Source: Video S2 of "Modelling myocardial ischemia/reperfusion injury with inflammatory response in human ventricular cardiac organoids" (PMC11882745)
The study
The authors grow cardiac organoids from human pluripotent stem cells, comparing protocols that activate or inhibit retinoic acid signalling, and then use organoids to model ischemia/reperfusion injury by hypoxia and reoxygenation.

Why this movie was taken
It is part of the basic description of organoids made with BMS493, an inhibitor of retinoic acid signalling (0.5 µM, Days 2 to 6 of differentiation). They are grown without added matrix gel in ultra-low-attachment 96-well plates and kept in serum-containing medium from Day 8 to Day 21. By its caption this organoid had no hypoxia/reoxygenation. The view is a single transmitted-light (bright-field) panel with one organoid nearly filling the field and cut off at top and bottom; there is no fluorescent marker, so brightness only reflects how much light passes through. The paper cites the movie with Day 21 data, but the exact day, the cell line (probably the hiPSC line ZB11AOF), the frame interval and the scale are not stated; no clock or scale bar is visible in the frames seen.

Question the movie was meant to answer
Does an organoid made with BMS493 show any movement of its own, and if so, where and with what timing?

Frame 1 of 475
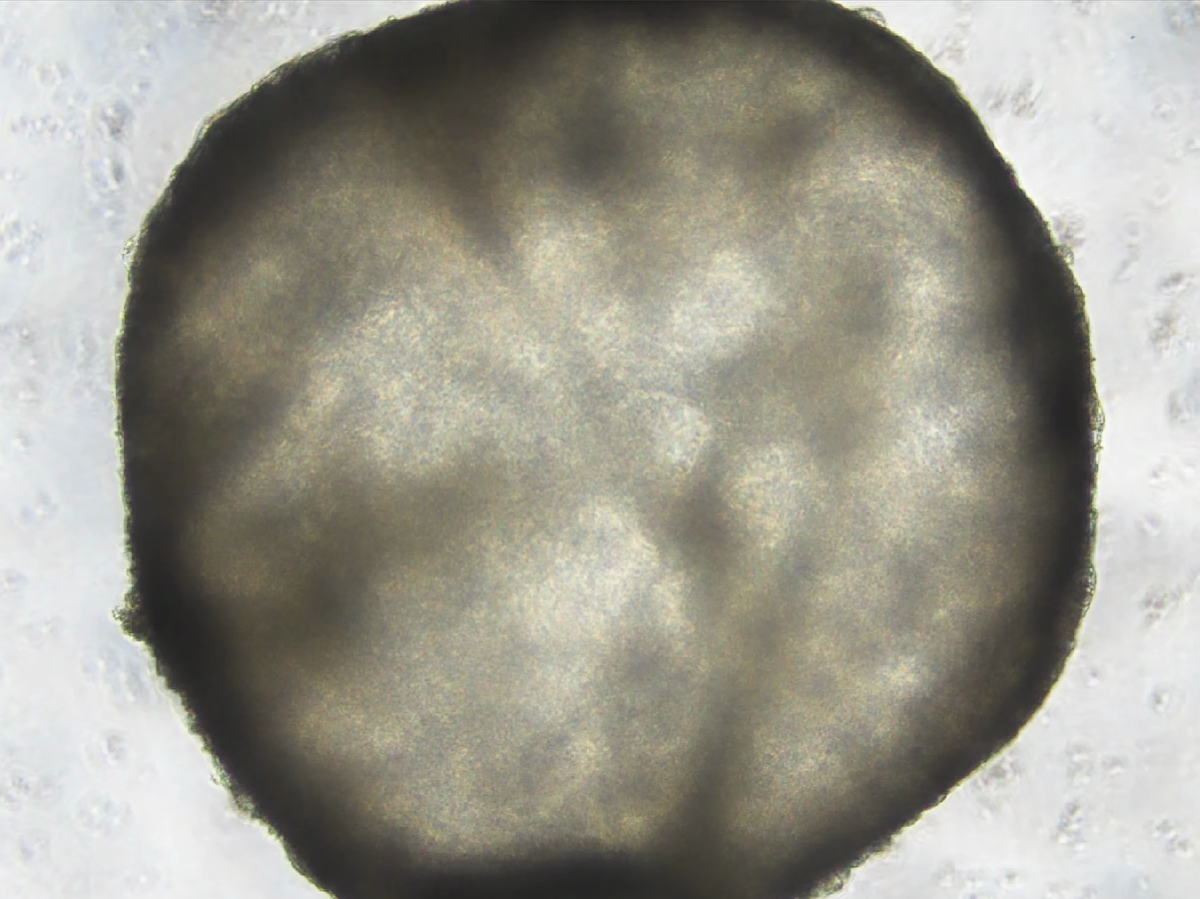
This cardiac organoid is a self-assembled ball of human heart-lineage cells, probably cardiomyocytes with some non-muscle cells, though nothing here is labelled to tell them apart. BMS493, a pan-retinoic acid receptor inverse agonist, was present while mesoderm was taking on cardiac fate; in other work, low retinoic acid signalling at that stage favours ventricular over atrial identity, which this movie cannot test. In stem-cell-derived cardiomyocytes generally, immature cells depolarise spontaneously, calcium enters and triggers more release from internal stores, myosin pulls on actin, and gap junctions pass the excitation to neighbours. The movie asks whether this tissue moves by itself, and whether any motion is local or shared, regular or irregular.

In this frame the organoid is a compact, rounded body with a continuous, slightly rough cellular surface and a few small cell clumps attached, so it has held together without matrix gel. Light passes unevenly through its interior: pale patches, some with rounded borders, lie between darker bands, which suggests thin regions or fluid-filled cavities separated by thicker tissue. The dark rim may be a dense wall, but a curved edge also bends light away. One still frame cannot show whether the tissue is relaxed, contracted or quiescent.

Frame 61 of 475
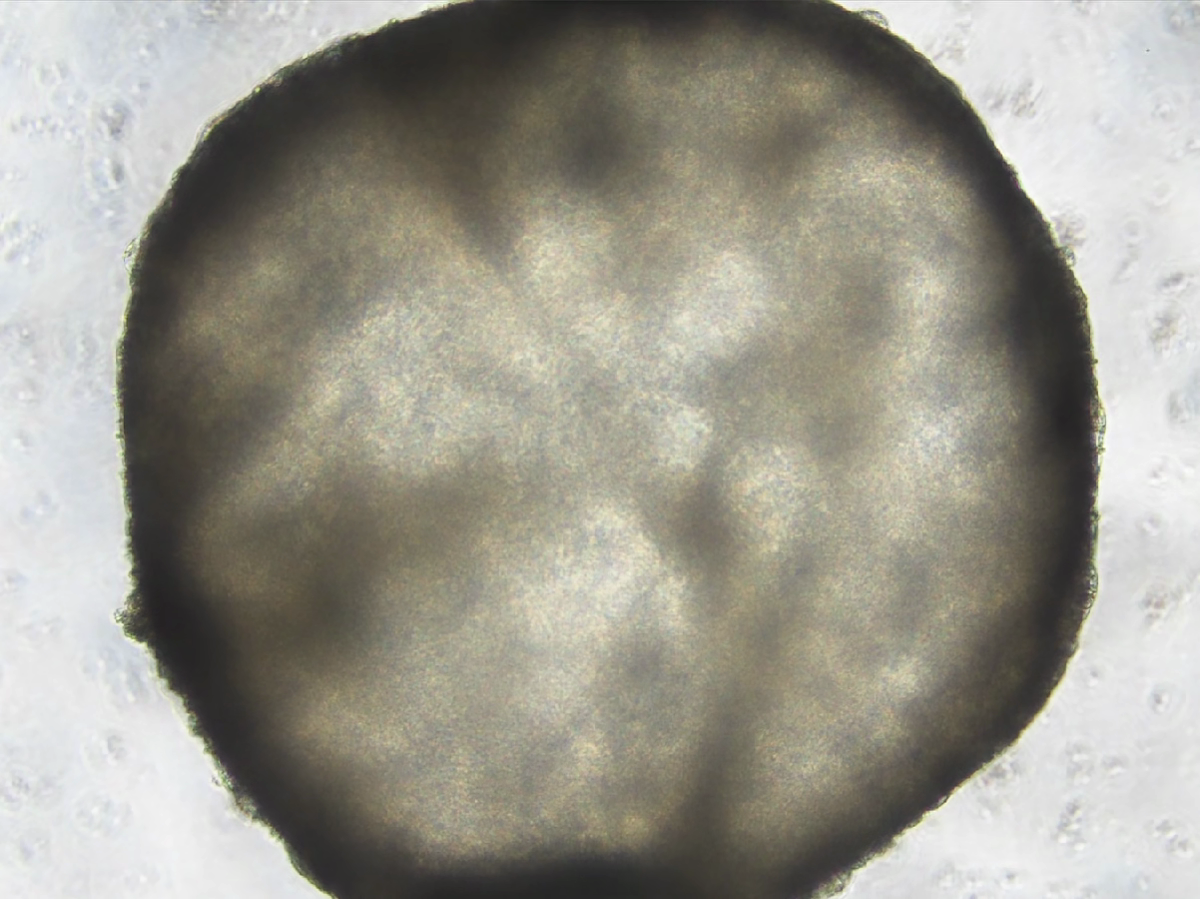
The organoid settles over roughly the first 30 frames and then rests, with no contraction anywhere in this interval. Both flanks drift the same way by about 0.2 percent of the organoid's width, so the body slides without narrowing, while the outside specks stay put. The drift slows steadily and is over by about frame 30; from there to frame 61 the wall and interior hold still.

A decelerating slide of the whole unanchored body is what the end of recovery from an earlier contraction would look like, with stretched tissue recoiling passively against drag. Settling after the plate was moved could look the same, so this tail alone does not prove a beat. No quick twitch interrupts the pause, so any cardiomyocytes that pace this tissue did not fire a visible beat during these 61 frames. Rhythm and electrical coupling remain unresolved.

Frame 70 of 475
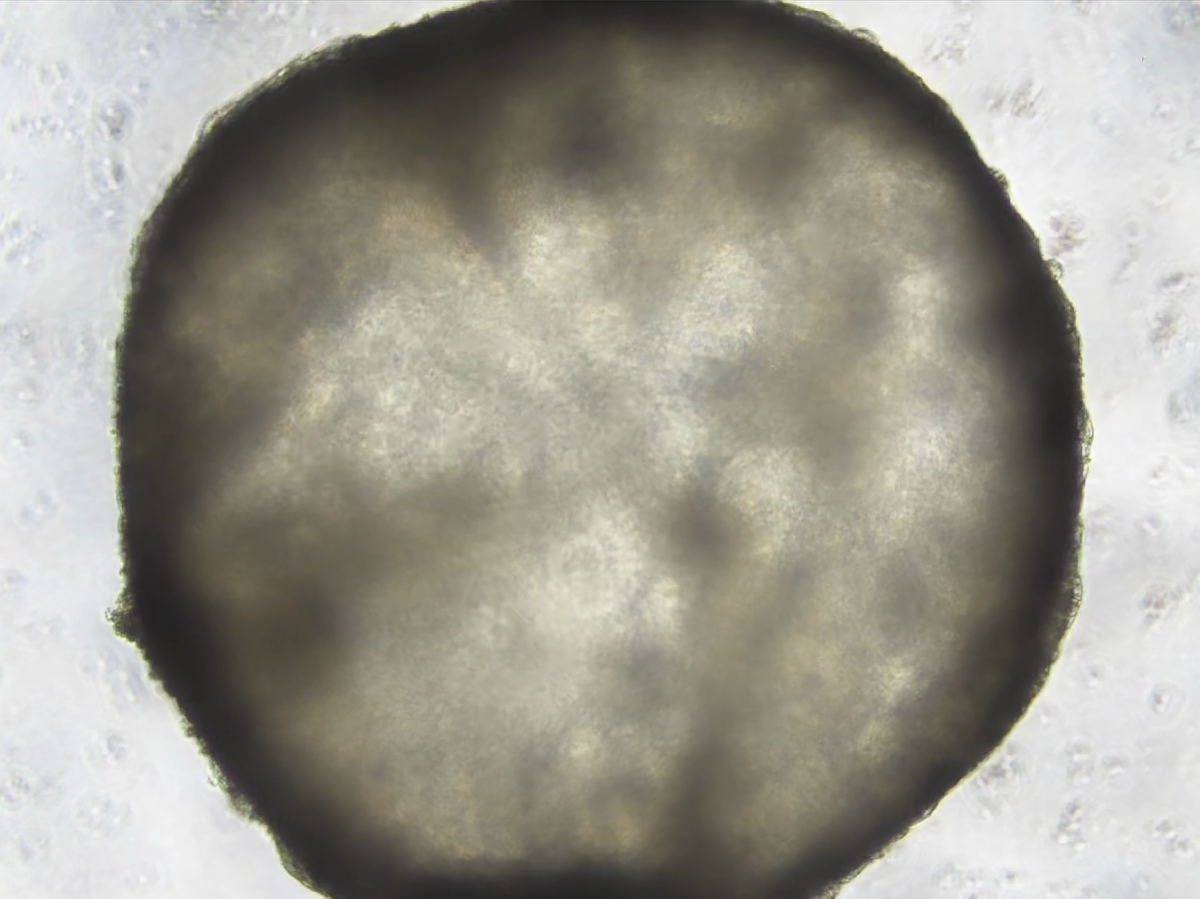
The organoid now makes its first clear movement, probably the start of a contraction. Its tissue holds still through about frame 63, and the interior begins to change at frames 64 to 65. The outline first swells by about a quarter of a percent of the organoid's width, to frame 67. Only then does one flank pull inward, by a little under two percent at frame 70. The opposite flank, with its attached clump, moves outward by about half a percent while the specks outside stay put, so this is not field drift. The unanchored organoid is sliding sideways as well as narrowing by just over one percent. Inside, a dark tissue mass near the clump-bearing flank shifts by more than two percent, partly toward that flank, so the tissue is deforming or tilting.

This abrupt onset after stillness makes slow settling a poor explanation. Probably cardiomyocytes in coupled regions were excited almost together, and calcium-triggered shortening pulled on the tissue. The brief swelling could be soft or fluid-filled parts bulging aside before the wall is drawn in. A nudge from outside remains possible, and because no relaxation has yet followed, neither a full beat nor a rhythm is established.

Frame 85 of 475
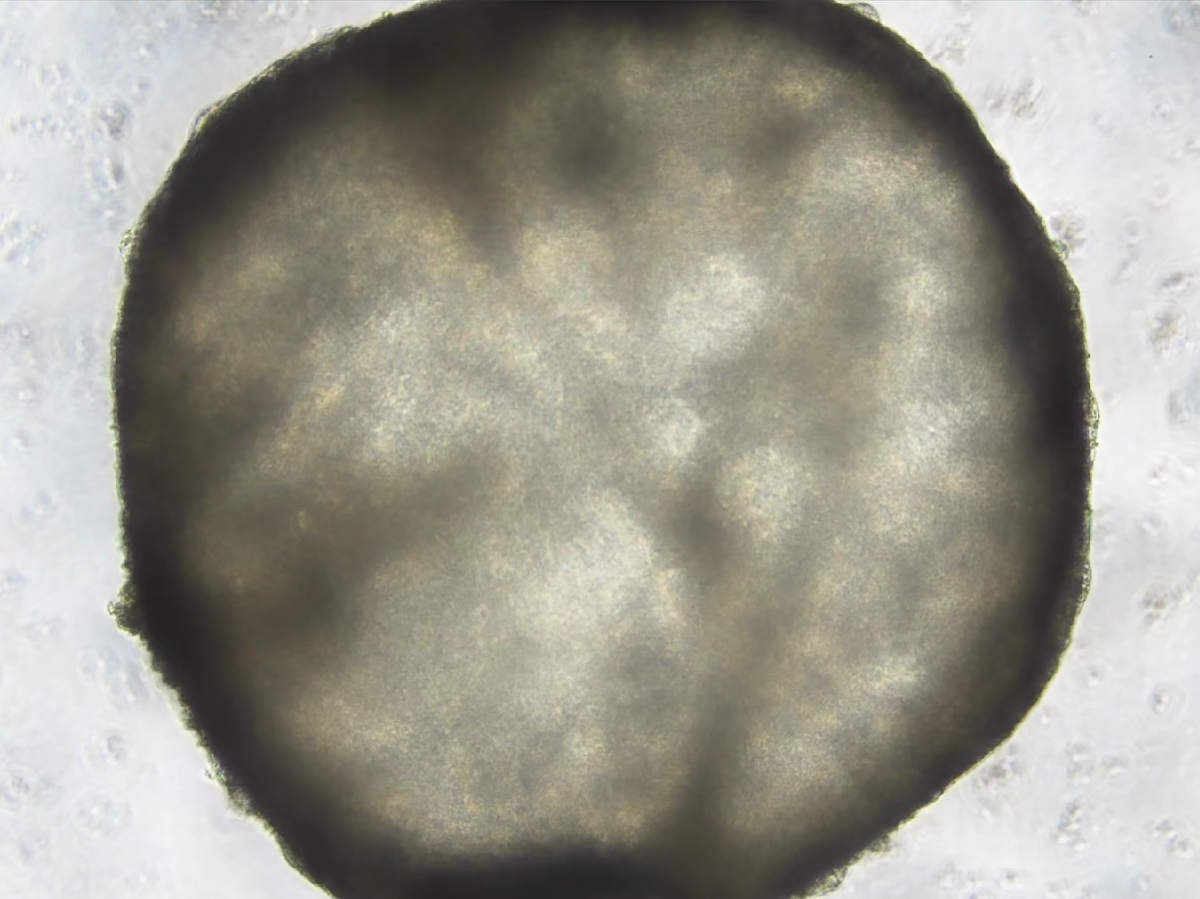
The organoid now completes its contraction and begins to relax, so the movement that began near frame 65 is very probably a beat. The flank that was moving inward goes about 0.7 percent of the organoid's width farther and is innermost around frames 73 to 75, roughly 2.4 percent in from rest. It is halfway back by about frame 80, and at frame 85 it is still moving, with about a quarter of the way left. The opposite flank moves another half percent outward by about frame 75. Its clump slides along the wall by nearly two percent to about frame 76, then starts back, while the outside specks stay put. The body is therefore rocking as well as narrowing. The dark mass inside, near that flank, goes about three and a half percent toward it before returning partway, more than either wall moves.

Relaxation is spread over more frames than the inward movement. Probably the cardiomyocytes pump calcium back into stores and out of the cell, myosin lets go, and the stretched wall and presumed cavities recoil. This return makes an outside nudge less likely, but one cycle cannot establish a rhythm.

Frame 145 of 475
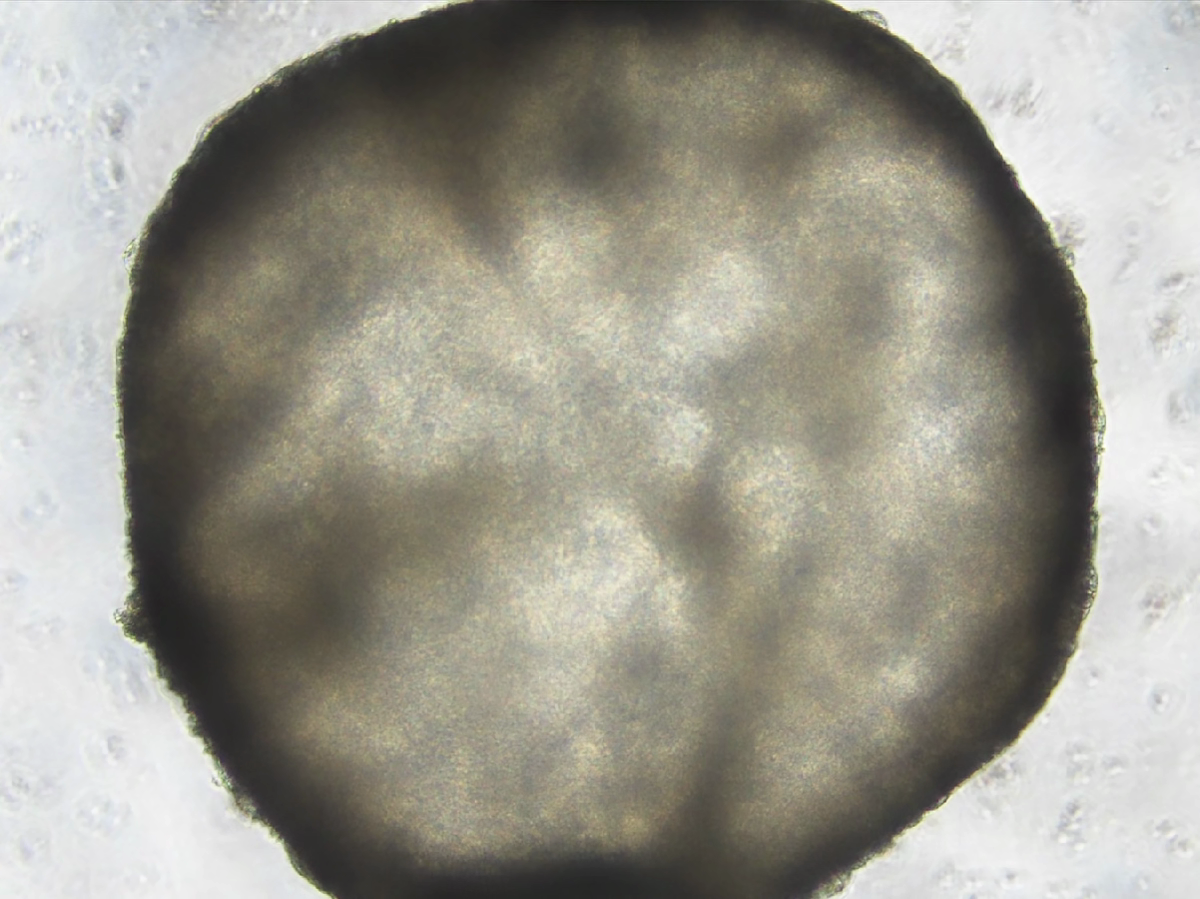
The organoid finishes recovering from its beat and then rests. The flank that pulled inward keeps creeping outward, by about 0.6 percent of the organoid's width, mostly by frames 105 to 115, then holds nearly still to frame 145. The opposite flank and its attached clump move inward by a similar amount while the outside specks stay put, so the width hardly changes. This late phase is mainly the unanchored body sliding back, reversing its sideways shift during contraction. Inside, the pale patches and the dark mass also return to within about a tenth of a percent of where they lay before the beat, so the deeper tissue is not left deformed.

This slow tail is probably passive recoil and viscous settling more than calcium removal. No second beat or brief twitch appears. Cardiomyocytes that pace this tissue therefore probably fire infrequently, but regularity remains untested.

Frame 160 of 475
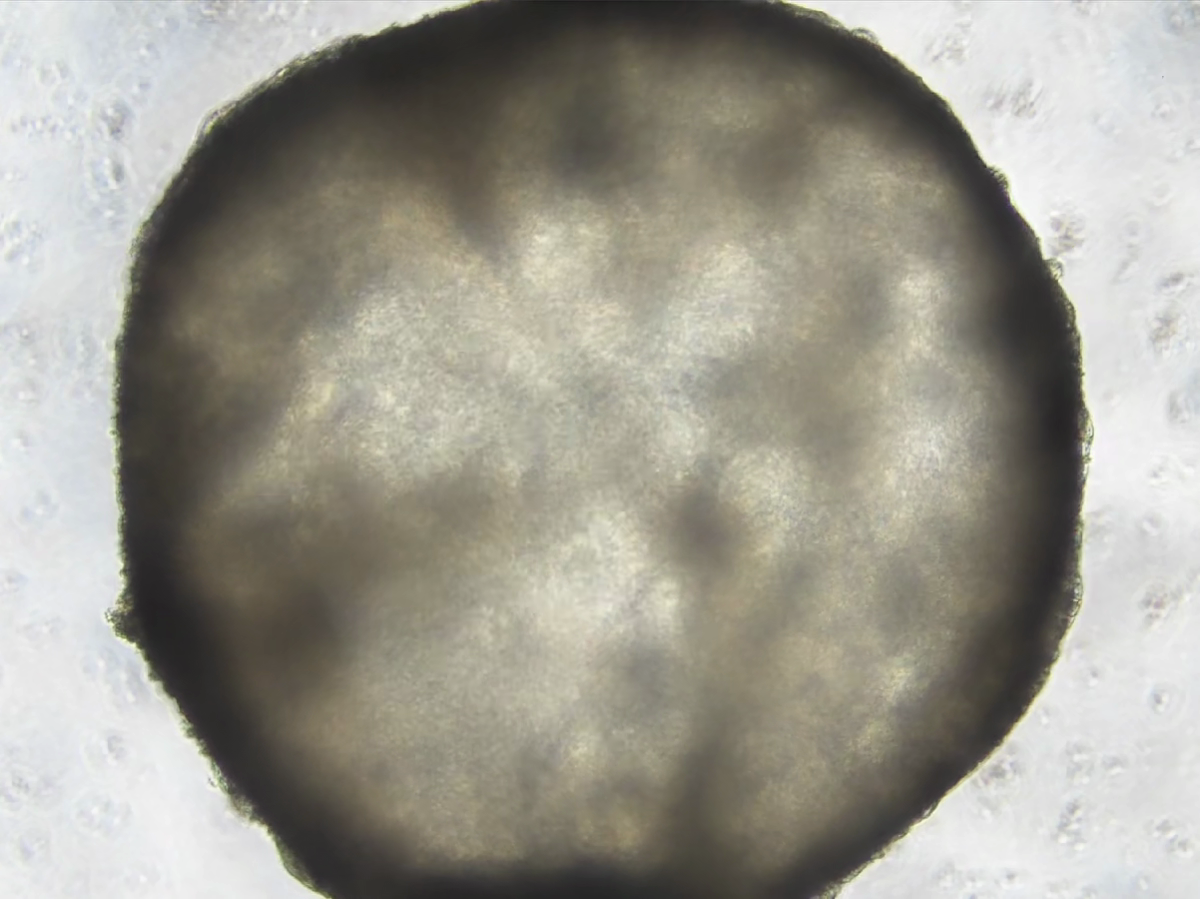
The organoid begins a second contraction about 90 frames after the first, so spontaneous, repeated beating is now much the best explanation. Its tissue rests through frame 154, the interior shifts from frame 155, and the outline again swells slightly before the same flank pulls in from about frame 158. By frame 160 that flank has moved inward by about one and a half percent of the organoid's width. The opposite flank and its attached clump move outward by roughly a third as much while the outside specks stay put, so the body again narrows as it slides sideways. Nearby pale patches change shape, as in the first beat.

This repeated order and direction suggests that cardiomyocytes are recruited in a similar pattern each time, probably from a recurring pacemaker region through gap junctions, with uneven muscle or support biasing the movement. Motion alone cannot locate that pacemaker. The long rest supports infrequent firing, but one interval cannot show regularity, and the unknown frame interval prevents a rate.

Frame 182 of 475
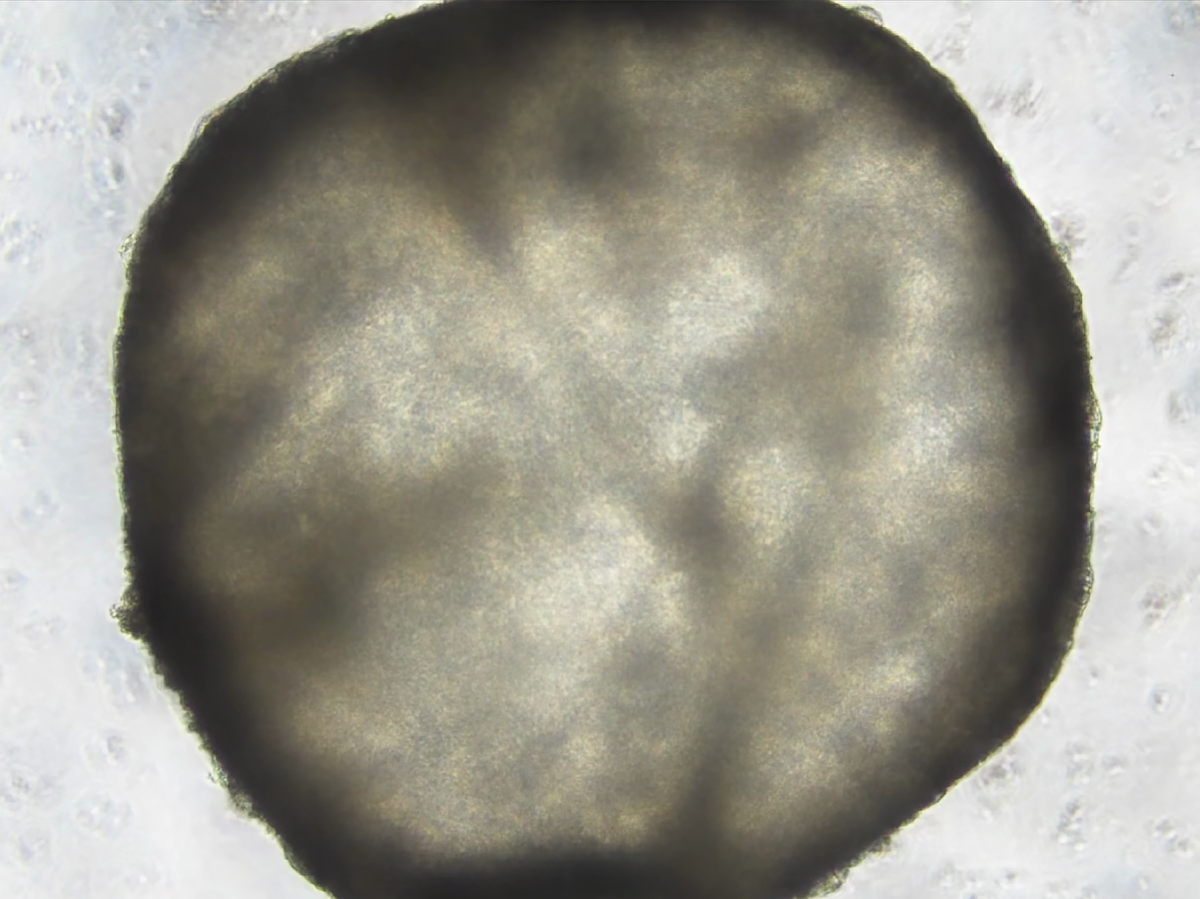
The organoid completes its second beat much as it did the first, so the same contract-and-relax cycle has now run twice. The flank that was pulling inward goes in by a little under one percent of the organoid's width beyond frame 160, is innermost near frame 164, and is already moving out by frame 167. It passes its frame 160 position by about frame 170, then slows and ends roughly one percent beyond it at frame 182. The opposite flank moves another half percent outward to about frame 165 and then edges back. Its clump slides along the wall by nearly two percent to about frame 168 and has mostly returned by frame 182. The sideways slide and rocking are therefore reversing while the body widens.

The faster early return is probably cardiomyocytes clearing calcium and releasing myosin, and the slower part recoil of stretched tissue. Inside, the pale patches shift back too, so deeper tissue probably takes the same path. This similar sequence suggests consistent recruitment through coupled muscle, but two beats give only one interval, and regularity needs a third.

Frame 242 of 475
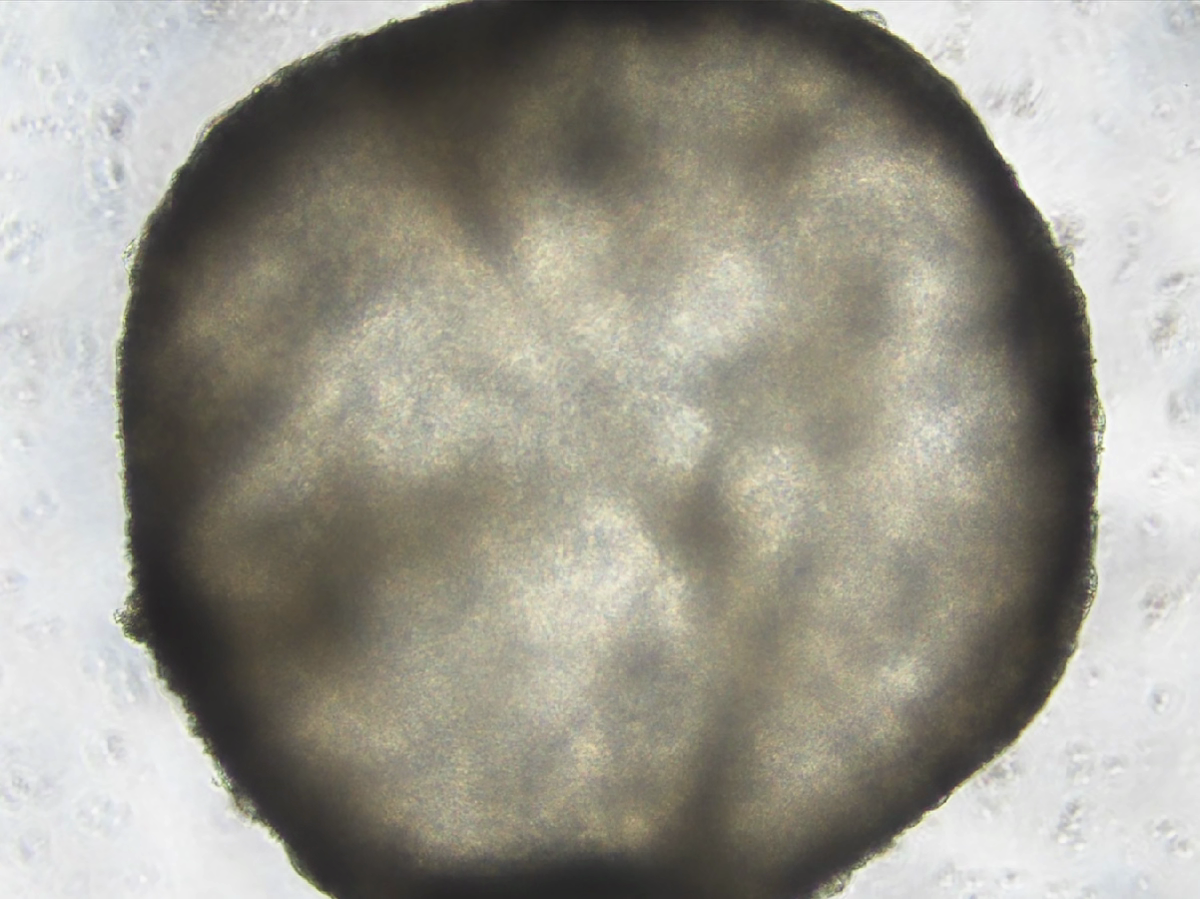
The organoid finishes recovering from its second beat and rests again, repeating the slow tail and pause that followed the first. The flank that pulled inward creeps out by about 0.4 percent of the organoid's width, mostly by about frames 202 to 212. The opposite flank and its clump edge inward by about as much, and the outside specks stay put. The unanchored body is therefore mainly sliding back, to within about a tenth of a percent of its earlier resting position.

From about frame 212 to 242 the wall and interior hold nearly still, with no beat or twitch. The muscle is mechanically recovered well before it fires again, so the interval is probably set by slow spontaneous depolarisation in pacing cardiomyocytes, not by how fast the tissue relaxes. A third beat at the first interval would start near frame 245, so regularity is still untested.

